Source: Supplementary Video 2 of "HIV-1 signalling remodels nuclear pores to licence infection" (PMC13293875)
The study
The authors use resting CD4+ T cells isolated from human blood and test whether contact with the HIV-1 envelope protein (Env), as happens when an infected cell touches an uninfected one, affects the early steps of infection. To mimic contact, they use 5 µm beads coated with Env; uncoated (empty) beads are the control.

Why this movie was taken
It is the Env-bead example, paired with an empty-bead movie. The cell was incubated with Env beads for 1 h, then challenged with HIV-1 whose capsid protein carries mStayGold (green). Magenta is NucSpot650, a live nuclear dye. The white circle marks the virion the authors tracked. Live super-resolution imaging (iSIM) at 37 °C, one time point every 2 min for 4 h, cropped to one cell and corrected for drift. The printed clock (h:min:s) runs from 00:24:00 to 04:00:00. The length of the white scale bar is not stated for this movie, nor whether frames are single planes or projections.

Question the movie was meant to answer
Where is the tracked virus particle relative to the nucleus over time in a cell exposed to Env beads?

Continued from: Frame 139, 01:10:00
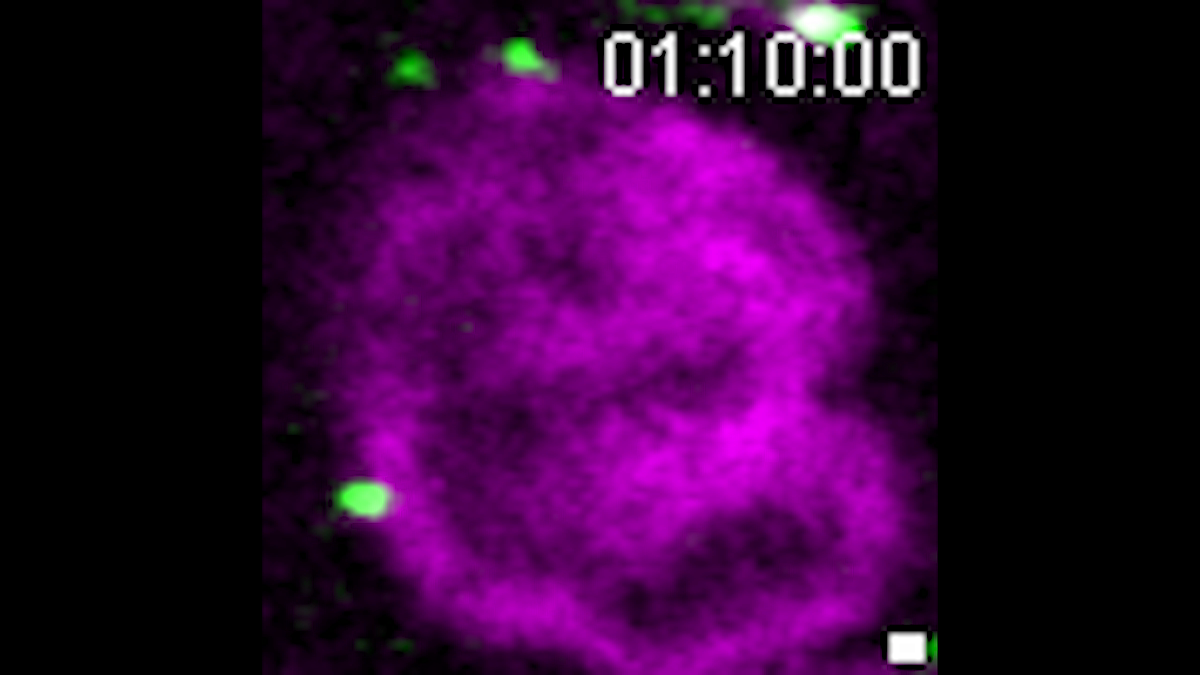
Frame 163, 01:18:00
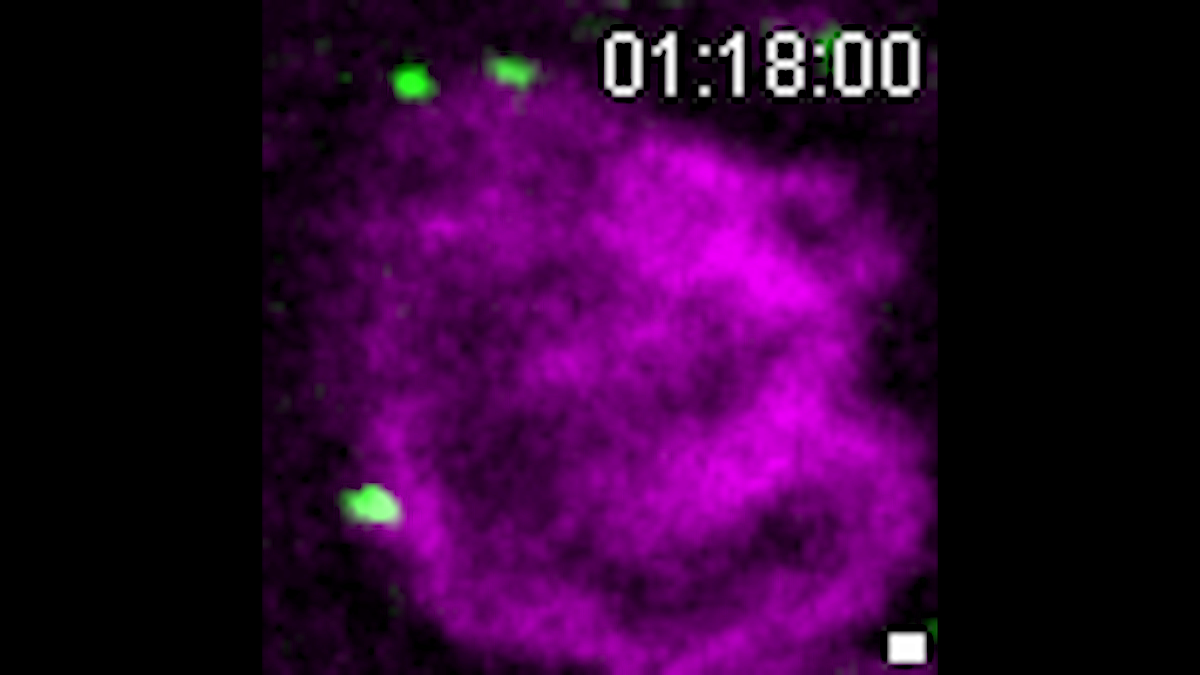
The tracked virus particle stays at the outer nuclear margin for another eight minutes. It shifts by only a fraction of its width and still just touches the chromatin edge at 78 min, so there is no entry and pore docking remains untested.

The nucleus changes more than the virus does. On the cleft side, the upper lobe bulges outward and a chromatin-poor pocket opens beneath its edge, faint at 74 min and distinct by 78 min, with a thin, uneven rim of NucSpot650 outside it. The pocket develops stepwise while the cleft persists, so the lobe is probably folding, or tilting to expose a nucleolus or looser chromatin. A chromatin-poor bleb is also possible, but without a lamina marker these cannot be separated.

Beyond the far end, the bright capsid object loses most of its NucSpot650 overlap by 74 min, then its capsid signal nearly disappears. It is probably leaving the imaged depth, and this loosens the earlier case for stably attached DNA-containing debris. The second capsid signal there brightens further but stays outside the nucleus.

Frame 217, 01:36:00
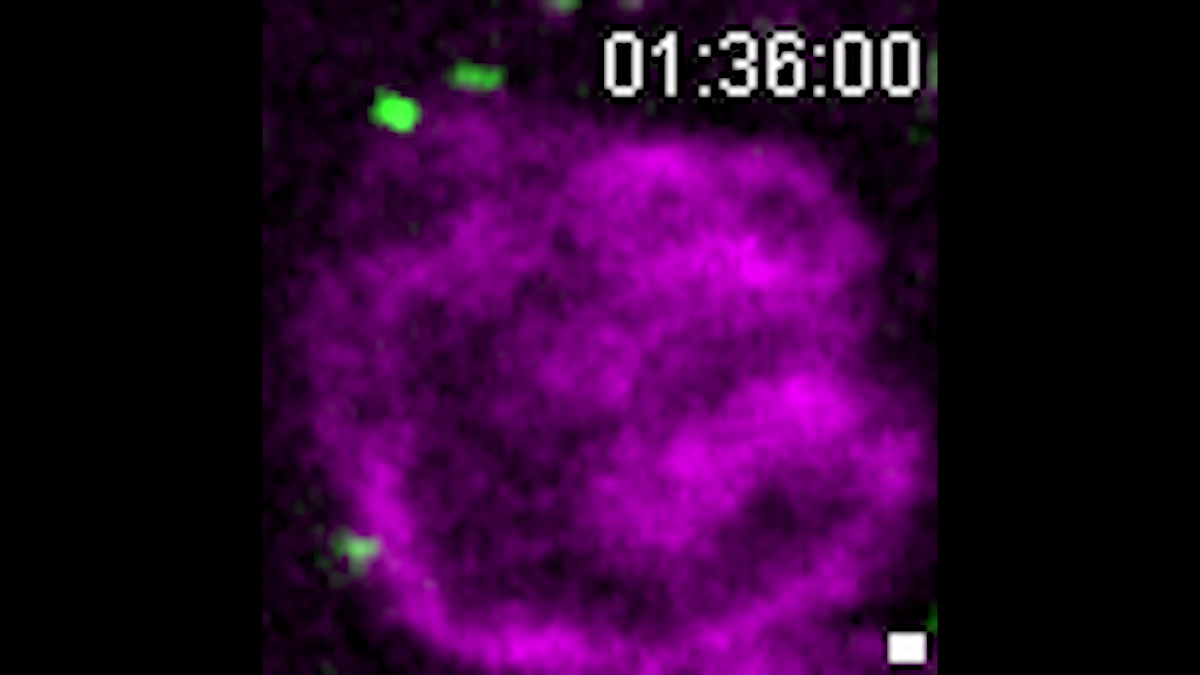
The tracked virus particle still has not entered the nucleus after 72 minutes, but its capsid signal is now fading. It remains bright through 86 min, shrinks and stretches by 92 min, and by 96 min has lost about half its brightness, as a smaller spot at the outer edge of the NucSpot650 rim. The bright capsid-positive particle beyond the far end does not visibly fade, so general bleaching is unlikely to be the main cause. The tracked particle has probably started to leave the imaged depth; loss of capsid protein, or separation of clustered virions, is also possible, and dimming alone cannot show uncoating.

The particle is also carried about its own width away from the far-end particles. The nucleus turns and shifts in the same direction, and this accounts for nearly all of the movement along the margin. The virus therefore keeps almost the same place on the rim, as a core at the envelope or a virion carried by the cell would.

The upper lobe rounds out, the cleft narrows, and a thicker, smoother chromatin rim now encloses the pocket. This favours a nucleolus, looser chromatin or a fold over an expanding bleb.

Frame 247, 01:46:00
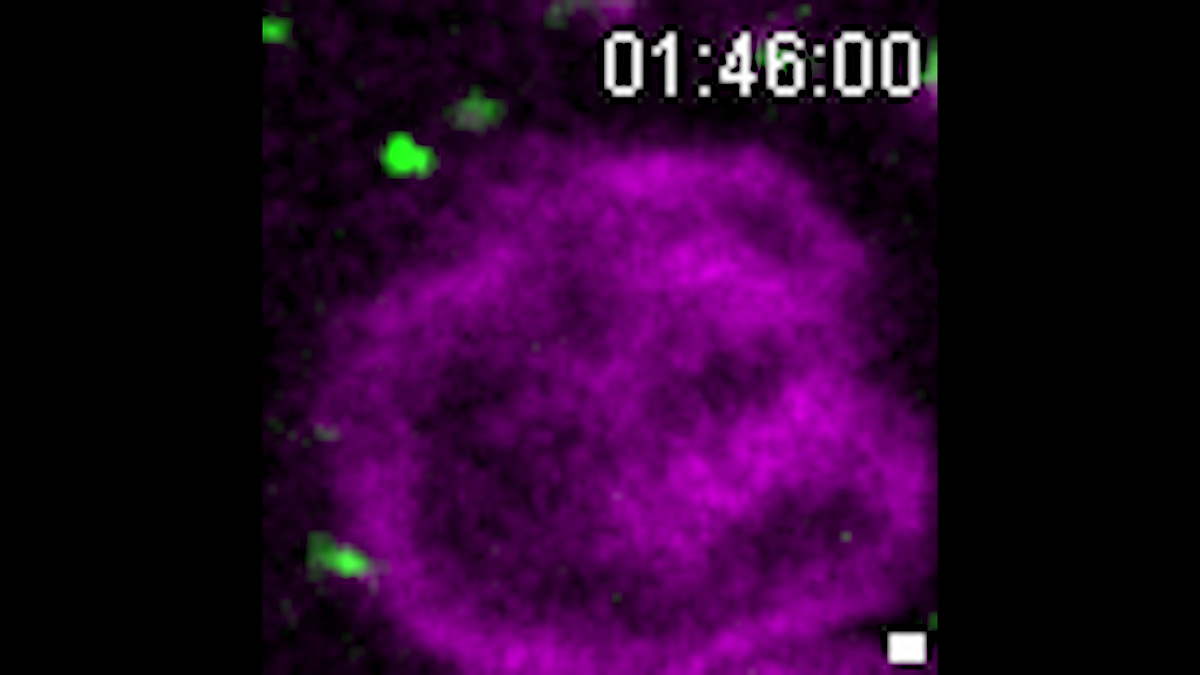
The tracked virus particle partly recovers its brightness and stays at the outer nuclear edge. Its capsid signal becomes compact at 98 min, stretches outward and dims by 102 min, then brightens by 106 min, with a strong part near the NucSpot650 edge and a weaker part further out. Even then it reaches only about 60% of its level at 86 min. A virion moving in and out of the imaged depth would explain the ups and downs, and so might two loosely associated particles; motion during exposure could also stretch it. The incomplete recovery means that some lasting loss of capsid protein, or of a second virion, cannot be excluded. None of this shows pore docking or uncoating.

Beyond the far end, the bright capsid particle moves steadily toward the nucleus by about its own width, while the tracked one shifts much less, so drift alone does not explain it. The hazy chromatin signal there withdraws to a clearer, rounder margin, leaving the particle outside. The cleft and upper pocket persist, so the nucleus is probably tilting or rounding up, bringing a different part of its edge into view.

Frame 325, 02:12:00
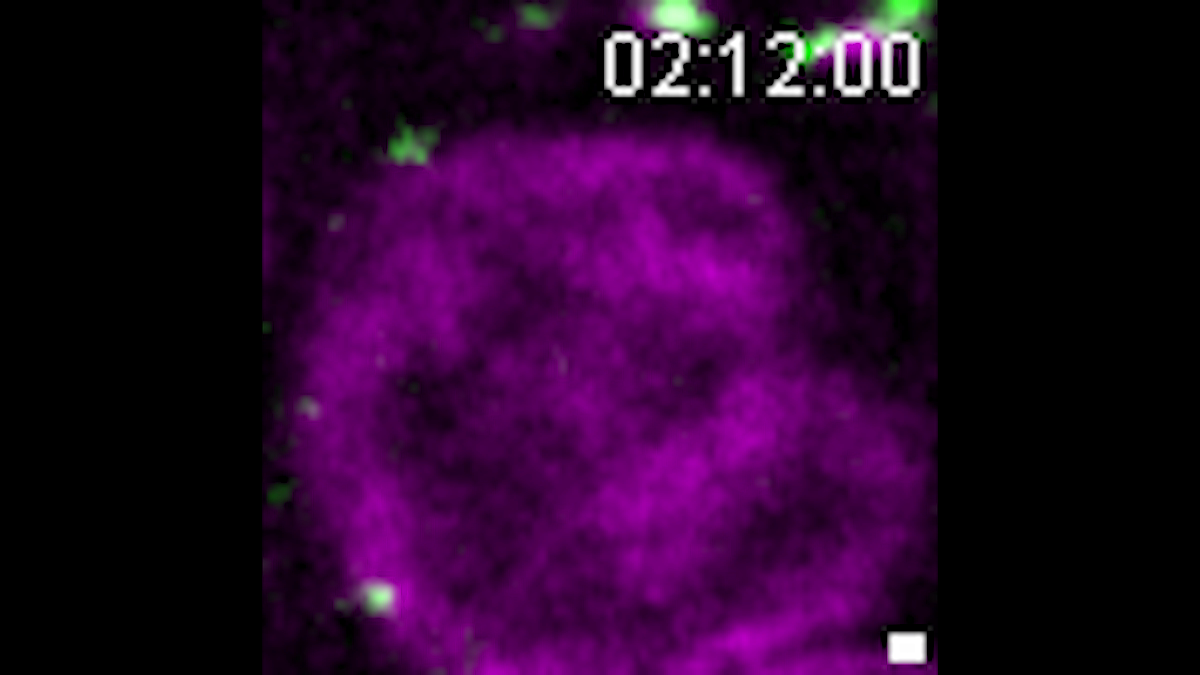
The tracked virus particle slides along the nuclear margin and ends on its outer edge, still not inside. Its capsid signal stays at or just outside the rim until 116 min, becomes faint and streaked at 118–124 min while just overlapping the edge, and recovers at the edge or just outside it at 126–128 min, again fitting movement through the imaged depth. By 132 min it is compact and touches the outer NucSpot650 rim, but it lies no deeper than during brief contacts such as those at 38 and 84 min. Between 128 and 132 min the nucleus shifts one way and the particle the other. Relative to the nucleus, the particle travels more than its own width along the rim and less than half its width inward. A core firmly held at one pore would not slide like this. A core moving along the envelope, or a virion in the thin cytoplasm or at the cell surface, would.

The upper lobe draws in on the cleft side and the notch opens, probably through nuclear displacement and tilting. The bright far-end particle is gone by 108 min, probably out of depth or detached, while its fainter neighbour ends beside the nucleus. Bright capsid objects overlapping NucSpot650 reappear beyond that end, again supporting virus on DNA-containing debris.

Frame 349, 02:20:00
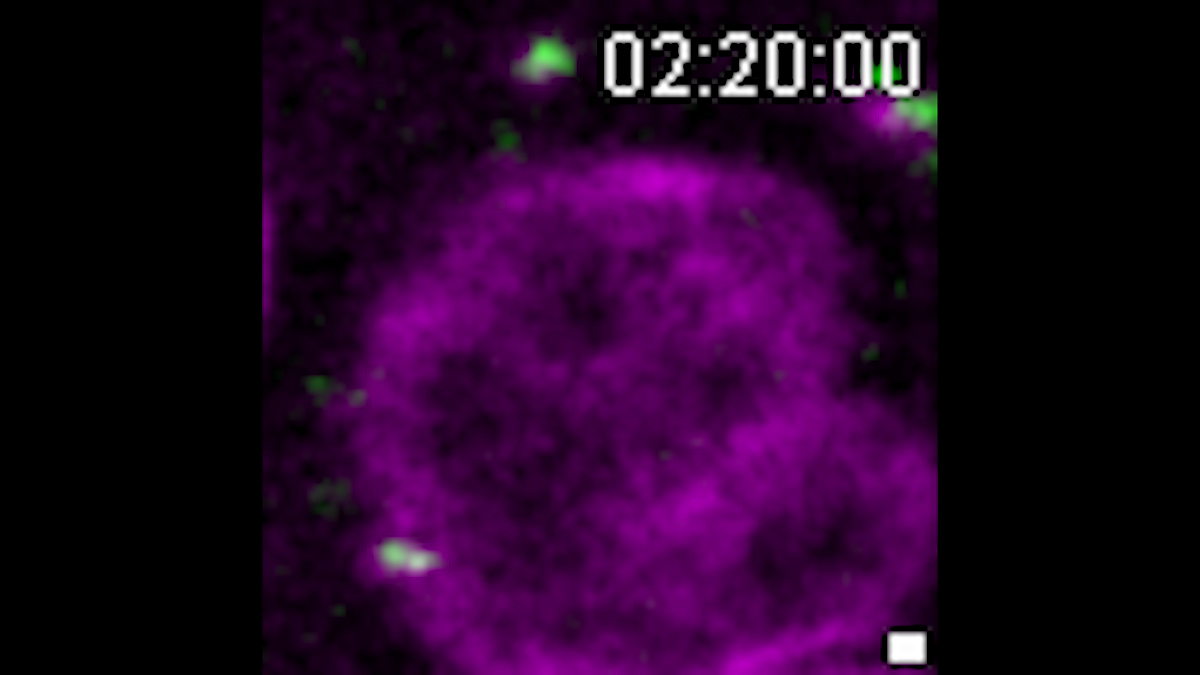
The tracked virus particle shifts inward across the nuclear edge and stays there, the first lasting change in its position. Until 132 min its capsid signal was centred on or close to the outer edge of the NucSpot650 signal. By 134 min its centre lies inside that edge by nearly its own width, within the outer part of the chromatin rim, and it is still there at 140 min. Nuclear movement does not account for all of this, because the particle also moves inward relative to the chromatin pattern. A core that has docked at the envelope, perhaps at a pore, would fit. A virion slipping over or under a tilted edge remains possible, and nothing reaches the nuclear interior. The signal dims at 134–138 min and stretches at 140 min, and the particle shifts back and forth along the rim by about its own width. Motion or a second particle could explain the two-part shape, so it need not show passage through a pore.

The upper pocket fills in as the chromatin pattern changes, favouring tilting over a bleb. Beyond the far end, NucSpot650 lies on the same side of both bright capsid objects at 138 and 140 min. Motion between exposures could cause this, so DNA-containing debris is less certain and the tracked particle's overlap needs caution too.

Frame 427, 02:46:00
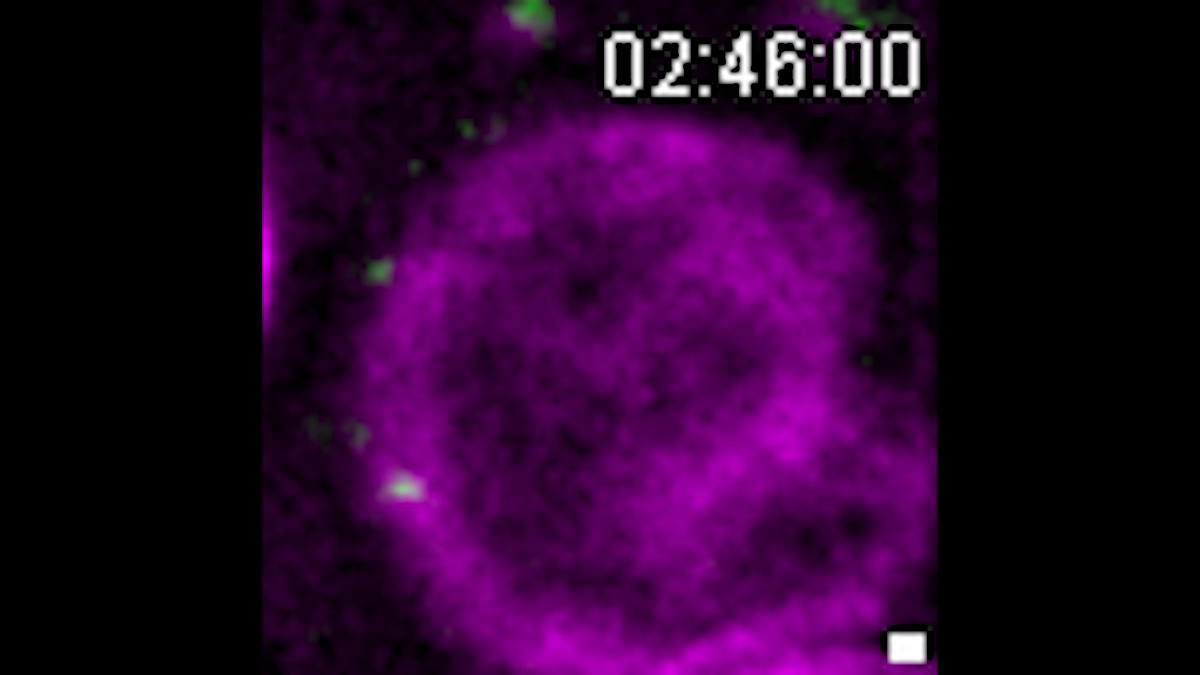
The tracked virus particle stays within the outer part of the nuclear rim for another 26 minutes and moves with the nucleus, which strengthens the case for attachment to the nuclear envelope. A circle at 144 min confirms that this persistent particle is the one the authors follow, and probably flags this rim contact. The adjacent nuclear margin swings outward until about 152 min and then draws back, and the capsid signal follows both ways. Between 152 and 166 min nucleus and particle both travel more than the particle's own width, inward and toward the far end, with almost no slip between them. The particle's centre stays about its own width inside the outer NucSpot650 edge. A core held at a pore would fit well, but so would a virion trapped in the thin cytoplasm above or below the rim. No passage into the nuclear interior is seen.

A dimmer capsid-positive neighbour stays separated from the chromatin by a gap, probably in outer cytoplasm or at the cell surface, and fades by 166 min. The stretched shapes at 156–160 min become compact again, so they do not show capsid passing through a pore.

The nuclear rim becomes thicker and clearer as the upper lobe rounds and the notch becomes shallower, probably through tilting or reshaping.

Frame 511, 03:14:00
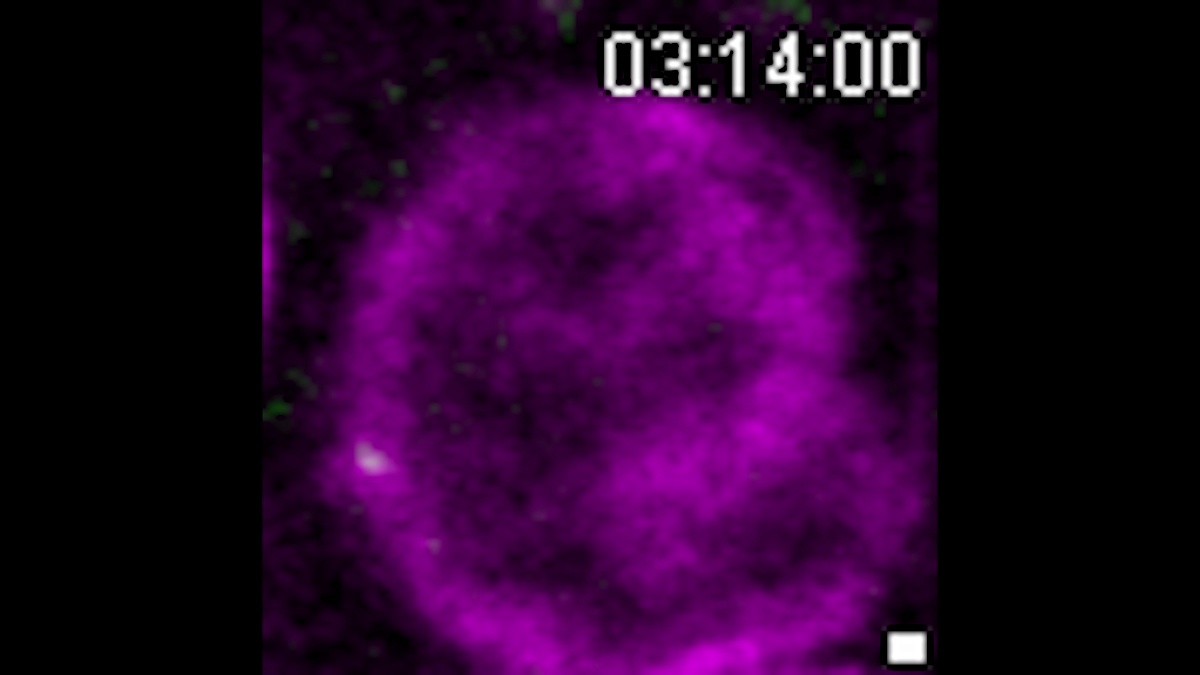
The tracked virus particle remains in the nuclear rim for another 28 minutes at an essentially constant depth. The nuclear margin beside it moves outward until about 188 min and then nearly stops; the capsid signal keeps pace, shifting by about its own width with little slip. Its centre stays roughly its own width inside the outer NucSpot650 edge throughout, with nuclear signal on its outer side, and comes closest to the brightest part of the rim around 178–182 min. From about 174 min it is dimmer and fluctuates, which could be movement in depth, bleaching or some capsid loss. Such lasting co-movement favours a core attached to the envelope, perhaps in a pore. Without a lamina or pore marker, a virion above or below a tilted edge remains possible.

Capsid-positive neighbours outside the nucleus behave differently, changing position and brightness across a gap from the rim, probably in outer cytoplasm or at the cell surface. The faint specks over the nuclear interior at 194 min resemble those outside the cell, so they are probably noise rather than imported capsids.

The nucleus keeps its shallow notch and lower chromatin-poor region, so displacement or slight tilting is likelier than major reshaping.

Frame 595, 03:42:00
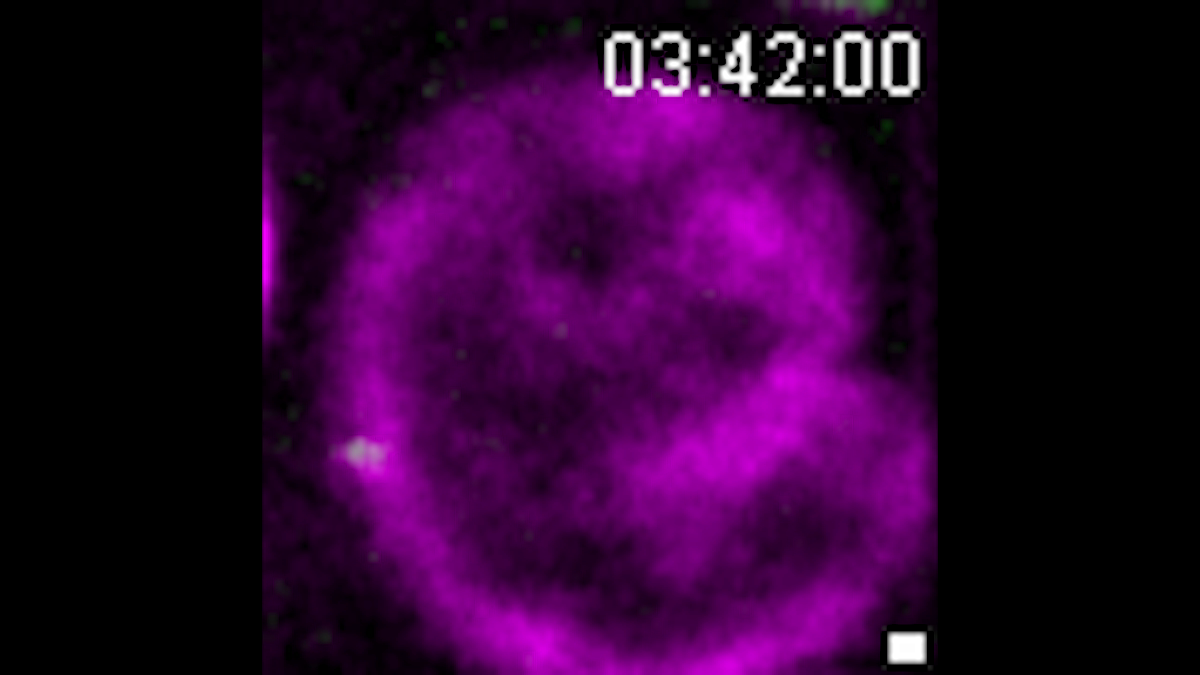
The tracked virus particle stays in the nuclear rim for another 28 minutes and shows no import; if anything it edges outward. Until about 206 min it keeps its earlier depth. From about 208 min its centre lies nearer the outer NucSpot650 edge, by roughly a third of its width, while the nucleus itself hardly moves. Its capsid signal is brightest at 198 min, then dimmer and stretched across the rim, at times in two parts (202–208 min), before becoming more compact at 222 min over the outer part of the band. A core held at the envelope would fit, perhaps at a pore and not progressing through it, but so would a virion above or below a tilted edge. The two-part shape could be motion, a change of depth or a second particle. The dim neighbour outside the nucleus disappears by 208 min, while the tracked particle persists.

The cleft sharpens as the lobe below it bulges outward, and the chromatin band running inward from it becomes brighter and better defined. This band is probably heterochromatin along an infolded envelope, brought into clearer view by tilting or gradual reshaping.

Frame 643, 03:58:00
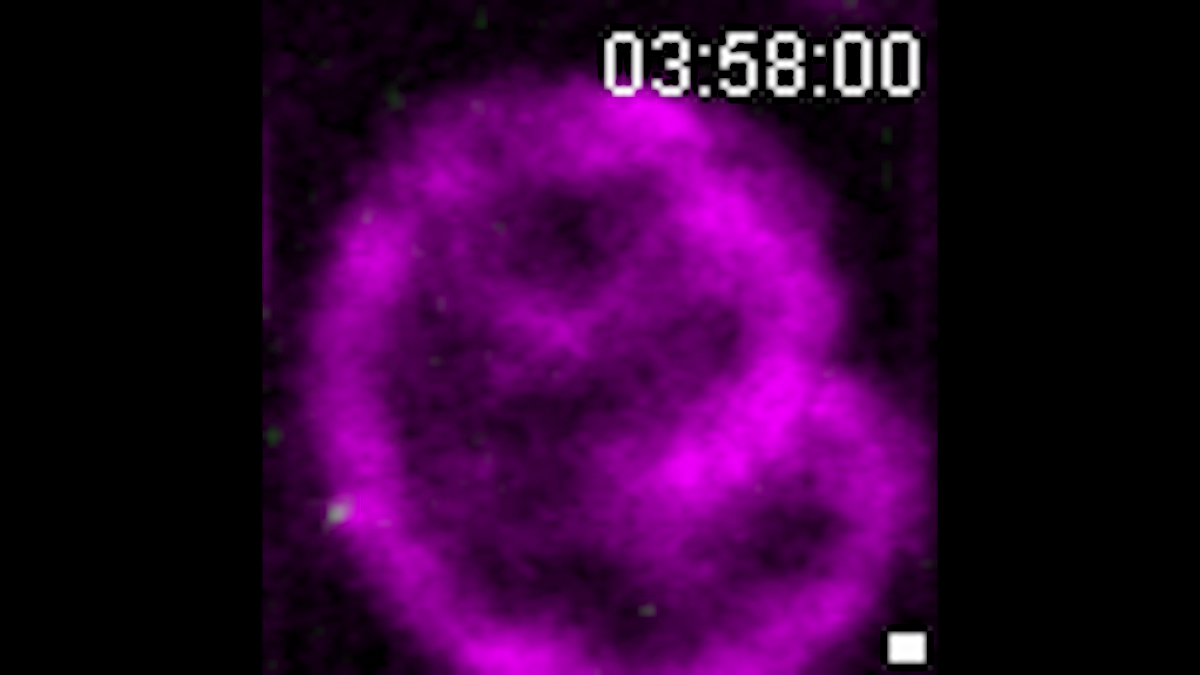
The tracked virus particle moves back out to the outer edge of the nuclear rim as four hours approach, and the movie has shown no clear nuclear entry. Its capsid signal, compact at 224 min, stretches and dims between 226 and 234 min, with a brief outward excursion at 228–230 min, then becomes compact again at 238 min on the outer edge of the NucSpot650 rim.

The adjacent margin moves outward, but the particle moves outward further, by more than half its own width relative to the nucleus. It also slides along the rim by about its own width beyond what the nucleus does. This weakens the case for a core fixed at one pore and would fit one that is losing its hold on the envelope. A core moving along the envelope, or a virion trapped in the thin cytoplasm, would also fit, and a tilting nuclear edge could mimic some of the outward shift. The speck over the lower interior appears only at 238 min, so it is not evidence of import.

The upper lobe draws in beside the cleft, and its diffuse chromatin patch resolves into a continuous, brighter peripheral band. Tilting, focus or slight reshaping is likelier than new chromatin condensation.

